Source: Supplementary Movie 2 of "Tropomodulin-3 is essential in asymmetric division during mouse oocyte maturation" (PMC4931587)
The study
The authors knock down or overexpress Tmod3, a protein that caps the pointed ends of actin filaments, in mouse oocytes maturing in culture, and examine actin and meiotic division.

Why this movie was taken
It is one of a pair (Movies 1 and 2; control and Tmod3 knockdown) testing cortical actin stability by fluorescence recovery after photobleaching (FRAP). From the order in the legend this should be the oocyte injected with Tmod3 double-stranded RNA, but no label in the frames confirms it. The oocyte is at meiosis I (MI) and expresses UtrCH-mCherry, a probe for actin filaments. Left: differential interference contrast; middle: presumably the actin probe in grey; right: presumably the overlay, probe in red. The outlined ellipse on the cortex is presumably the bleached region. Two scans were taken before a 5.508 s full-power bleach; later scans are 0.97 s apart. The printed clock ends at 45.59 s and probably counts from the first scan after bleaching. Confocal, 63x objective with 4x zoom; no scale bar.

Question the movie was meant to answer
How does the actin-probe signal in the targeted cortical region behave over time after the bleach?

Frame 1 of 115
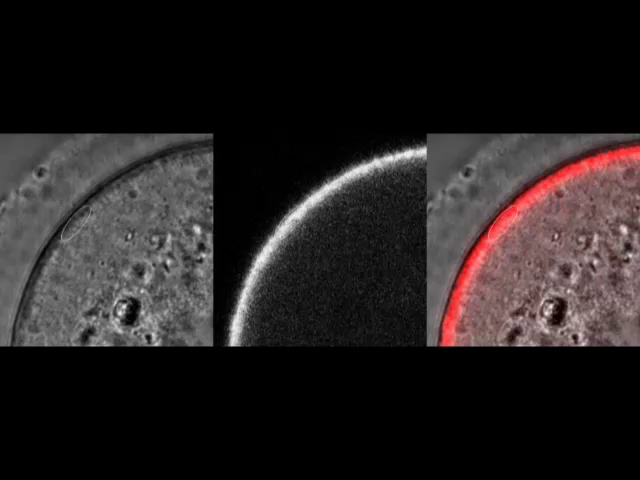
The mouse oocyte in meiosis I carries a shell of actin filaments just beneath its plasma membrane. In oocytes generally, this cortex provides stiffness, helps hold the spindle near the surface and supports polar body extrusion. Filaments grow mainly at barbed ends and lose subunits from pointed ends. Tmod3 caps the pointed ends, so losing it should free them and could speed turnover or thin the network. This oocyte is presumably the Tmod3 knockdown.

The cortex looks intact and probably not yet bleached: UtrCH-mCherry marks an unbroken band along the visible arc, as strong inside the outlined ellipse as beside it. The cytoplasm is far dimmer, with a weak, grainy signal that would include unbound probe and any sparse cytoplasmic filaments. In DIC, granular, vesicle-containing cytoplasm lies under a smooth surface, with the zona pellucida outside and no visible bleb or furrow.

The bleach will destroy mCherry fluorescence in the ellipse, ideally leaving the filaments in place. Because UtrCH binds filament sides reversibly, recovery can come from probe exchange with the cytoplasm, from filament turnover, or from sideways movement of neighbouring cortex. Fast recovery alone would therefore not prove that the actin is unstable; that inference needs the control oocyte.

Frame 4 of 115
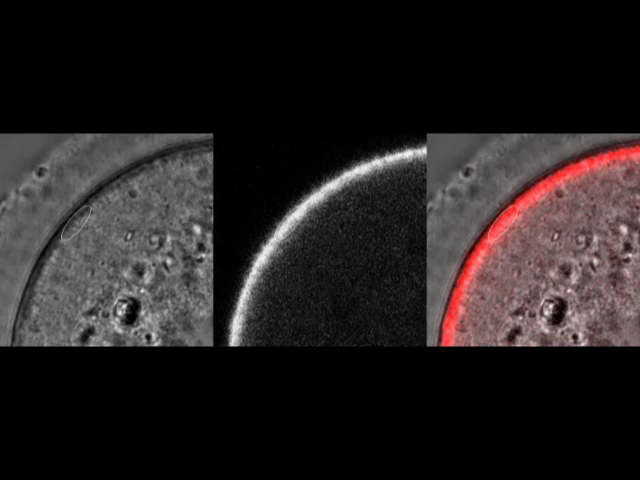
The cortical actin shell is still at its pre-bleach steady state. UtrCH-mCherry forms the same continuous band along the arc, with no lasting drop inside the ellipse compared with the cortex on either side, so the bleach has probably not happened yet. Only the fine grain of the signal changes, most clearly in the cytoplasm of the last frame; this is probably a second baseline scan with its own noise rather than new filaments.

A constant band does not mean static actin: filaments could be assembling and disassembling, and probe binding and releasing, at matched rates without altering the total signal. The bleach is needed to expose that hidden exchange. The oocyte surface and the larger vesicles also hold their positions, so the target region starts on the same stretch of cortex, with no visible drift or contraction to confuse the baseline over this very short interval.

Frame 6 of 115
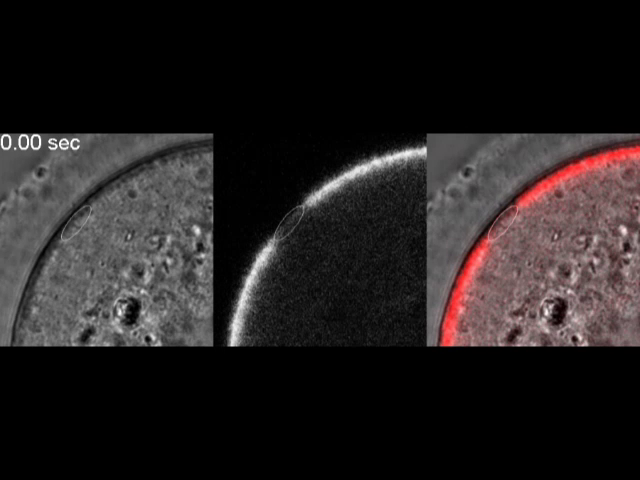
The laser has now destroyed most of the mCherry in one patch of cortex, while the actin filaments there are probably still in place. UtrCH-mCherry inside the ellipse has dropped to about a tenth of its earlier level above cytoplasm, leaving only a faint streak along the line of the cortex, and the clock reads 0.00 s. DIC supports optical bleaching rather than a physical break: the oocyte surface stays smooth across the patch, with no bleb or indentation, although DIC cannot resolve the filaments themselves.

The faint streak could be probe that escaped bleaching, or fresh probe that bound during the 5.5 s bleach or just after it. Just beyond both ends of the ellipse the bound signal is down by about a tenth, probably from laser spread, perhaps with some exchange during the bleach, while cortex farther along the arc keeps its full signal. The cytoplasm beside the patch has also dimmed, by about a fifth, and the loss shrinks to nothing deeper in the cell. Part of that is lost glow from the cortex itself, but unbound probe was probably bleached too as it drifted through the beam. The probe nearest the patch may therefore be partly dark, leaving deeper cytoplasm and the bright flanking cortex as possible sources for recovery.

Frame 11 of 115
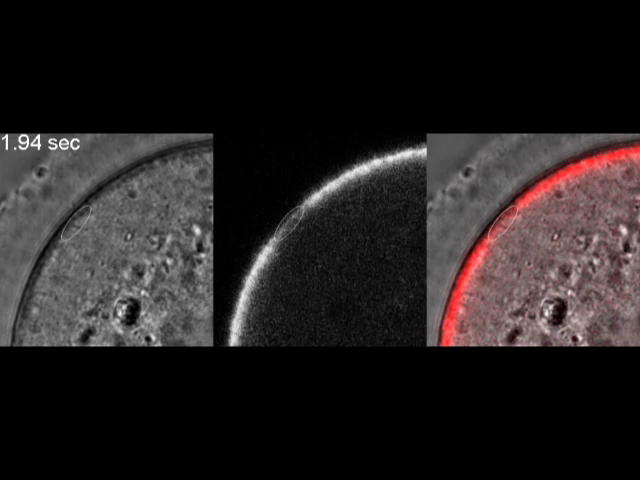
The bleached cortex is already regaining fluorescent probe, which shows that actin filaments, or at least binding sites for UtrCH, remain there. Within 1.94 s the faint streak has become a clearer band inside the ellipse, following the line of the neighbouring cortex but still far dimmer than it. The gain is visible by 0.97 s and a little stronger one scan later.

The signal rises along the length of the patch, with no bright front clearly advancing from its ends. That favours supply from the cytoplasm over sliding of neighbouring cortex, although the patch is small and the images are noisy. Over so short a time, bleached UtrCH-mCherry is probably leaving filaments and unbleached probe taking its place; fast-turning-over filaments could add to this, and these scans cannot separate the two. DIC shows the same smooth surface, with no sign of contraction or repair of a wound.

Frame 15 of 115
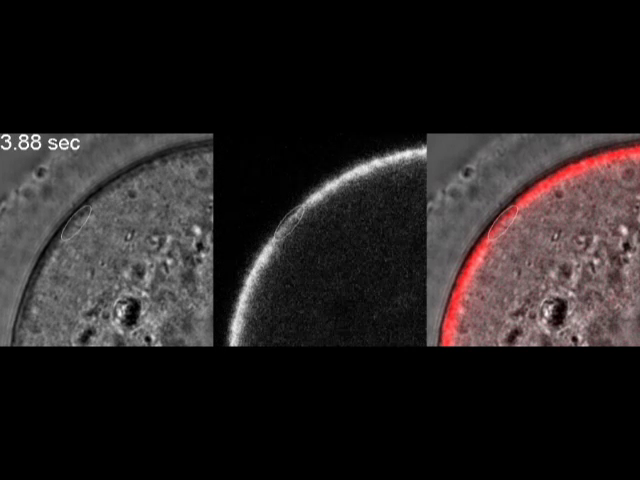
The bleached cortex keeps exchanging dark UtrCH-mCherry for fluorescent probe at a brisk pace. Relative to flanking cortex, the band inside the ellipse climbs from about 30% of its pre-bleach level at 1.94 s to about 39% at 2.91 s and 47% at 3.88 s, so each scan adds a real step, though the patch is still clearly dimmer than the cortex on either side.

The middle of the patch brightens as fast as the ends, and the dark gap grows shallower without getting narrower, which still fits supply from the cytoplasm. The ends look fuller because they were bleached less deeply to begin with, and neither end has a consistent lead over the other. A little lateral input, such as probe hopping between nearby filaments, is possible but is not needed to explain this.

The band returns in line with the old cortex, and the DIC outline is unchanged, so the actin scaffold has probably kept its place while its label is renewed. Whether the filaments themselves are also turning over remains unresolved.

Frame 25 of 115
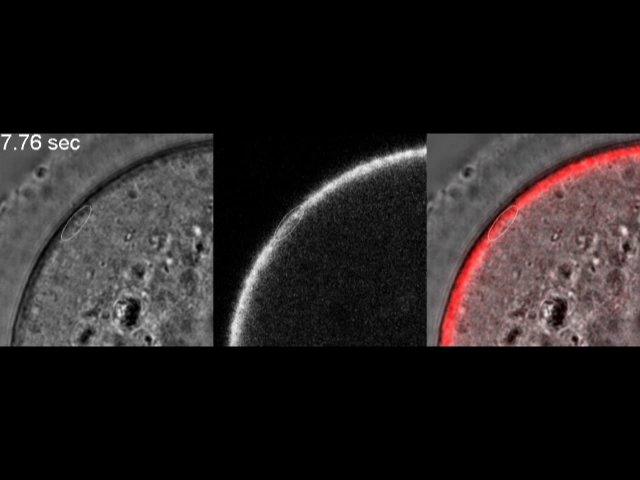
The bleached cortex continues to refill with fluorescent UtrCH-mCherry, so its actin filaments are still offering sites that exchange probe. By 7.76 s the band inside the ellipse has risen from about 47% to about 62% of its pre-bleach level, measured against flanking cortex, and it is better joined to the cortex at both ends while remaining dimmer than it. The gain is already slowing: the patch adds roughly 4% of its starting level per second here, against nearly 10% per second just after the bleach. Slowing is expected as fewer sites still hold bleached probe.

The middle brightens along with both ends, and no bright edge marches inward, so binding from the cytoplasm probably remains the main route, without excluding some lateral input. Bright grains within the patch change between scans and are better read as noise than as new actin foci. The remaining deficit could be slowly exchanging probe, longer-lived filaments or fluorescent probe lost in the bleach; later scans should show whether it closes.

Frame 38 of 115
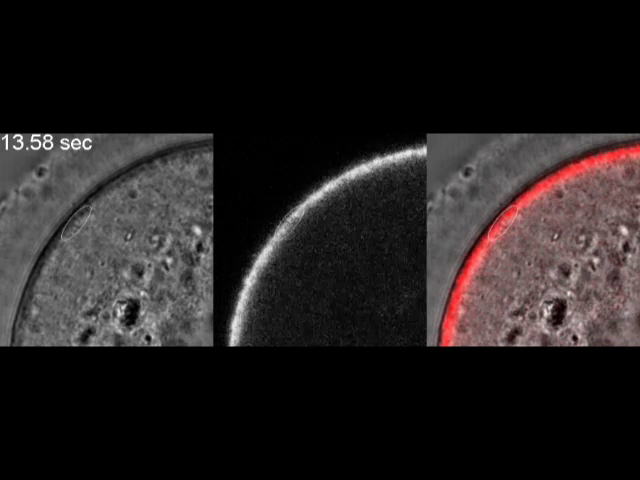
The bleached cortex is still gaining fluorescent UtrCH-mCherry, but much more slowly than in the first few seconds. Between 7.76 and 13.58 s the band inside the ellipse rises from about 62% to about 73% of its pre-bleach level relative to flanking cortex, becoming more continuous while staying dimmer than its neighbours. The pace is about 2% of the starting level per second, half that of the previous interval, and there is no plateau yet.

The slowing does not by itself require two kinds of site: a single exchange step slows in this way as the bleached probe is used up. A slower fraction, from tighter binding or longer-lived filaments, could be present as well, and fluorescent probe lost in the bleach could lower the level the patch can reach. Both ends stay ahead of the middle, as they have since the bleach left them less dark, so lateral input remains unproven. The oocyte surface in DIC keeps its position, arguing against cortical contraction or flow as the source of the gain.

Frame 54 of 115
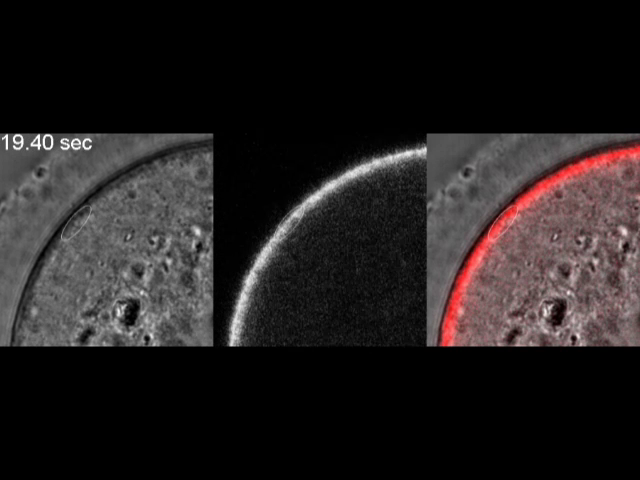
The bleached cortex is still slowly exchanging dark UtrCH-mCherry for fluorescent probe and has not yet reached a steady level. From 13.58 to 19.40 s the band inside the ellipse stays continuous and creeps from about 73% to about 78% of its pre-bleach level relative to flanking cortex. Single scans flicker by an amount not much smaller than this gain, so the rise shows only across several scans, and by eye the patch already looks nearly settled, a little dimmer than its neighbours.

Most of the bound probe in this patch has therefore exchanged within about 15 s. The remaining deficit could be probe held on longer-lived or less accessible filaments, or reflect fluorescent probe lost in the bleach. The unbleached cortex has itself faded by about 7% since the bleach, probably from repeated scanning, perhaps with some dark probe from the patch and nearby cytoplasm binding there; the fade partly hides the patch's recovery. The oocyte surface holds its position in DIC, again giving no sign of cortical flow.

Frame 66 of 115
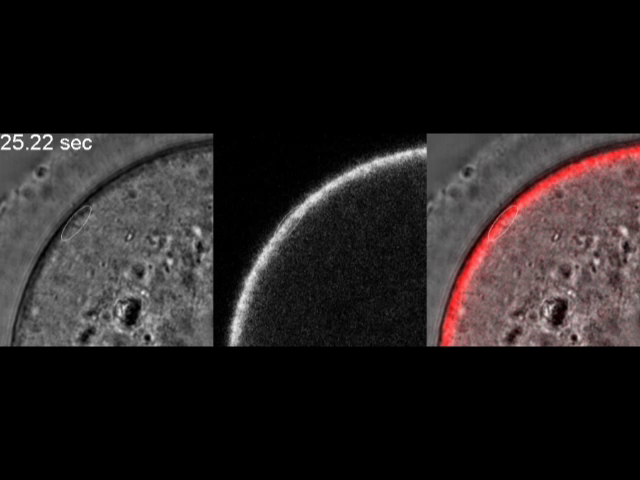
The bleached cortex is still taking up a little more fluorescent UtrCH-mCherry: between 19.40 and 25.22 s the band inside the ellipse rises from about 78% to about 83% of its pre-bleach level relative to flanking cortex. The gain is small enough to be hidden by flicker in any pair of scans, but it is steady across the interval. The band stays continuous and joined to the cortex at both ends, slightly dimmer than its neighbours.

This slow tail fits the last easily exchanged sites swapping their probe. The return towards the flanking level also suggests that the patch kept or renewed most of its probe-binding sites, so bleaching probably did not strip away much of the actin. It does not show whether individual filaments persisted or were replaced at matched rates, so it cannot yet be read as an effect of losing Tmod3. The oocyte surface and nearby vesicles hold their positions in DIC, again with no sign of cortical flow.

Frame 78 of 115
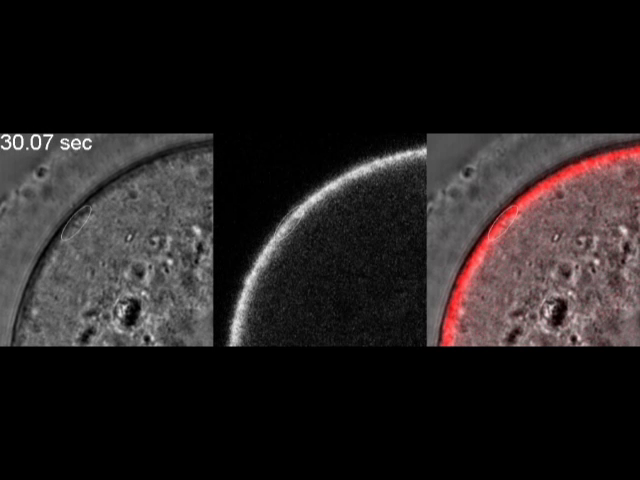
The bleached cortex has now reached a plateau: from 25.22 to 30.07 s bound UtrCH-mCherry inside the ellipse stays at about 84% of its pre-bleach level relative to flanking cortex, with no trend beyond the flicker between scans. The band remains continuous and somewhat dimmer than before the bleach, while the flanking cortex barely changes over these seconds.

The level begins to constrain the remaining deficit of roughly 15%. If it is still-bleached probe, that probe is probably held on sites exchanging over tens of seconds or longer, much more slowly than the fraction that refilled early. A permanent local loss of probe, or a slightly thinner cortex in this patch after the bleach, could leave the same gap. A general loss of fluorescent probe would dim the flanks too and largely cancel in the comparison. The oocyte surface and larger vesicles keep their positions in DIC, so cortical movement is not visibly hiding a continuing recovery.

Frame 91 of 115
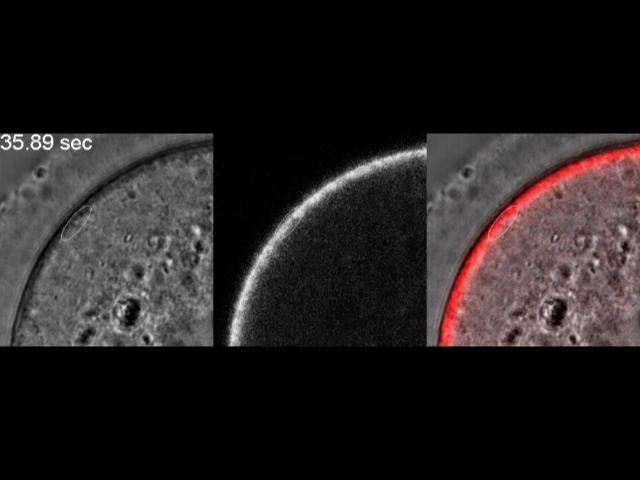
The bleached cortex holds its plateau from 30.07 to 35.89 s: bound UtrCH-mCherry inside the ellipse stays at about 85% of its pre-bleach level relative to flanking cortex, with no trend beyond flicker, and the flanking cortex is also nearly steady. The plateau has now lasted about 10 s, so any probe still waiting to exchange is a small fraction or leaves very slowly.

The new event is in the cytoplasm. From about 31 s a small, faint focus of UtrCH-mCherry begins to stand out on the cortex-facing side of a dark vesicle, well away from the bleached patch, and it strengthens through 35.89 s in the same place. It is probably a compact cluster of actin filaments, either assembling there or drifting into the focal plane; in mouse oocytes, nodes of the cytoplasmic actin network often sit on Rab11a vesicles (PMC5187413), but nothing here identifies this vesicle.

If this is the knockdown oocyte, a steady cortex is not surprising: Tmod3 would have been depleted well before imaging, so its loss should show as an altered recovery or actin level rather than as thinning during these seconds. DIC again shows no shift of the oocyte surface.

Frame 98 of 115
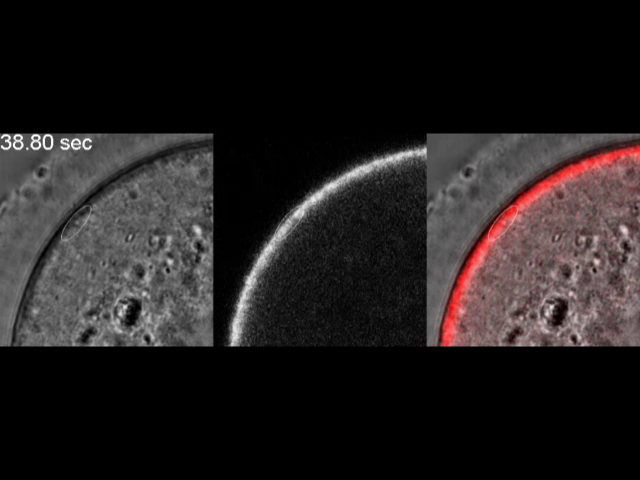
The bleached cortex shows no change from 35.89 to 38.80 s, so its exchange of UtrCH-mCherry appears balanced. The band inside the ellipse stays continuous with its neighbours at about 85% of its pre-bleach level relative to them, and its bright grains shift between scans just as they do in unbleached cortex, which points to noise rather than local actin assembly.

By eye the patch falls close to the brightness range of the flanking cortex, which itself varies along the arc. The middle of the patch nevertheless remains below its own starting level, while the ends have nearly caught up. That could be a slowly exchanging fraction, or a local loss of binding sites where the bleach was deepest. Either way it describes probe binding and does not show how long the filaments live.

The cytoplasmic focus of UtrCH-mCherry keeps brightening beside the same vesicle without moving, which makes chance noise unlikely and supports a real filament cluster, although slow focal drift could still be bringing it into view. The oocyte surface and larger vesicles hold their positions in DIC, so there is still no sign of cortical flow.

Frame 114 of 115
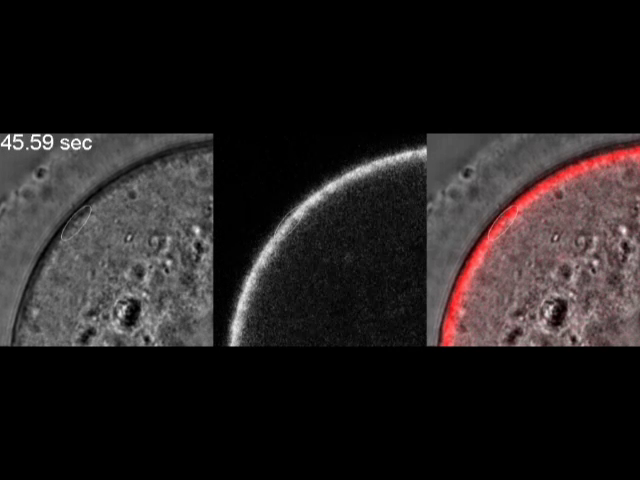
The bleached cortex ends the recording on its plateau: from 38.80 to 45.59 s bound UtrCH-mCherry inside the ellipse stays near 85% of its pre-bleach level relative to flanking cortex, and the oocyte surface stays put in DIC. Deeper in, the cytoplasmic focus beside the vesicle brightens slightly more, reaches about twice the signal of the cytoplasm around it and persists to the last scan.

Over the whole movie, the patch fell close to cytoplasmic level, regained half of what it would recover in about 5 s and most of it by about 15 s, crept up until about 25 s, then held for some 20 s. Most bound probe was therefore exchangeable, and the cortex kept or renewed its binding sites without visible flow or damage.

Probe exchange alone could produce this curve; actin turnover may contribute, but labelled actin would report it more directly. If this is the knockdown, an effect of losing Tmod3 on cortical stability can be judged only by comparing normalised recovery rate and extent with the control, across several oocytes.

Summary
The meiosis I oocyte keeps a dense actin shell beneath its membrane, and UtrCH-mCherry binds the sides of those filaments reversibly. The two baseline scans show a continuous band. The bleach then takes the targeted cortex to about a tenth of its earlier level above cytoplasm at 0.00 s, without visible damage in DIC. Measured against unbleached cortex, the patch is back to about 31% at 1.94 s, 62% at 7.76 s, 73% at 13.58 s and 83% at 25.22 s, then holds near 85% to 45.59 s.

The patch fills along its whole length; through the first 10 s the dark gap grows shallower without narrowing, and the oocyte surface does not shift. Cytoplasmic probe replacing bleached probe is therefore the likeliest main route, although some lateral exchange is possible. The cortex kept or renewed its binding sites. Whether filaments persisted or turned over at matched rates is unresolved. From about 31 s a small focus of the probe also builds up in the cytoplasm beside a vesicle and persists.

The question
The movie answers how the probe signal behaves. It falls sharply (frame 6), rises quickly (frames 11 to 25), slows (frames 25 to 54), creeps up until about 25 s (frame 66) and then holds steady (frames 78 to 114). The half-time is about 5 s and the plateau about 81 to 90% depending on how much of the patch is included, assuming the display is linear. A single exchange step describes the curve nearly as well as two. The unbleached cortex fades by roughly a tenth over the recording, so the uncorrected signal understates the recovery.

The movie alone does not show whether losing Tmod3 destabilises cortical actin. In the paired movie, presumably the control, the patch treated the same way recovers more slowly (half-time about 6 to 7 s) and less completely (about 70%, still creeping up at the end). The faster, fuller return here is in the direction expected if the cortex, or its hold on the probe, were less stable in the knockdown. It is one oocyte of each kind, their identity is inferred from the legend order, and a difference in probe level or exchange could give the same contrast.

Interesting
The bleach dims more than its target. Cortex just beyond the patch loses about a tenth and nearby cytoplasm about a fifth, while distant cortex and deep cytoplasm are unchanged in the first scan afterwards. The long bleach probably darkened a local part of the free probe pool, which could slow early recovery; lost glow from the cortex explains some of it. Confidence is moderate. Varying bleach duration would test it.

The cytoplasmic focus that appears at about 31 s reaches about twice the surrounding signal by the end and stays beside one vesicle. In mouse oocytes, nodes of the cytoplasmic actin network often sit on Rab11a vesicles (PMC5187413), so this may be such a node assembling. Confidence that it is real is high; that it assembled, rather than drifted into focus, is low. A weaker focus comes and goes in the paired movie, so it is not evidence for a Tmod3 effect. Stacks over time with a vesicle marker would tell.

Recovery takes seconds, although single molecules of the minimal utrophin actin-binding domain stay on filaments for only about 1.1 s on average in vitro, with a slower second class of binding (PMC7688639). Rebinding in a dense cortex, the slower class or a partly dark local pool could each explain the gap. Confidence is low. FRAP of labelled actin beside UtrCH, with a filament-stabilising drug, could separate probe exchange from filament turnover.

Some small cytoplasmic vesicles change position or appearance while the oocyte surface stays still. The cytoplasmic actin network is known to carry Rab11a vesicles in mouse oocytes (PMC5187413), but focal drift could mimic movement here, so confidence is low to moderate. Tracking labelled vesicles in three dimensions would help.

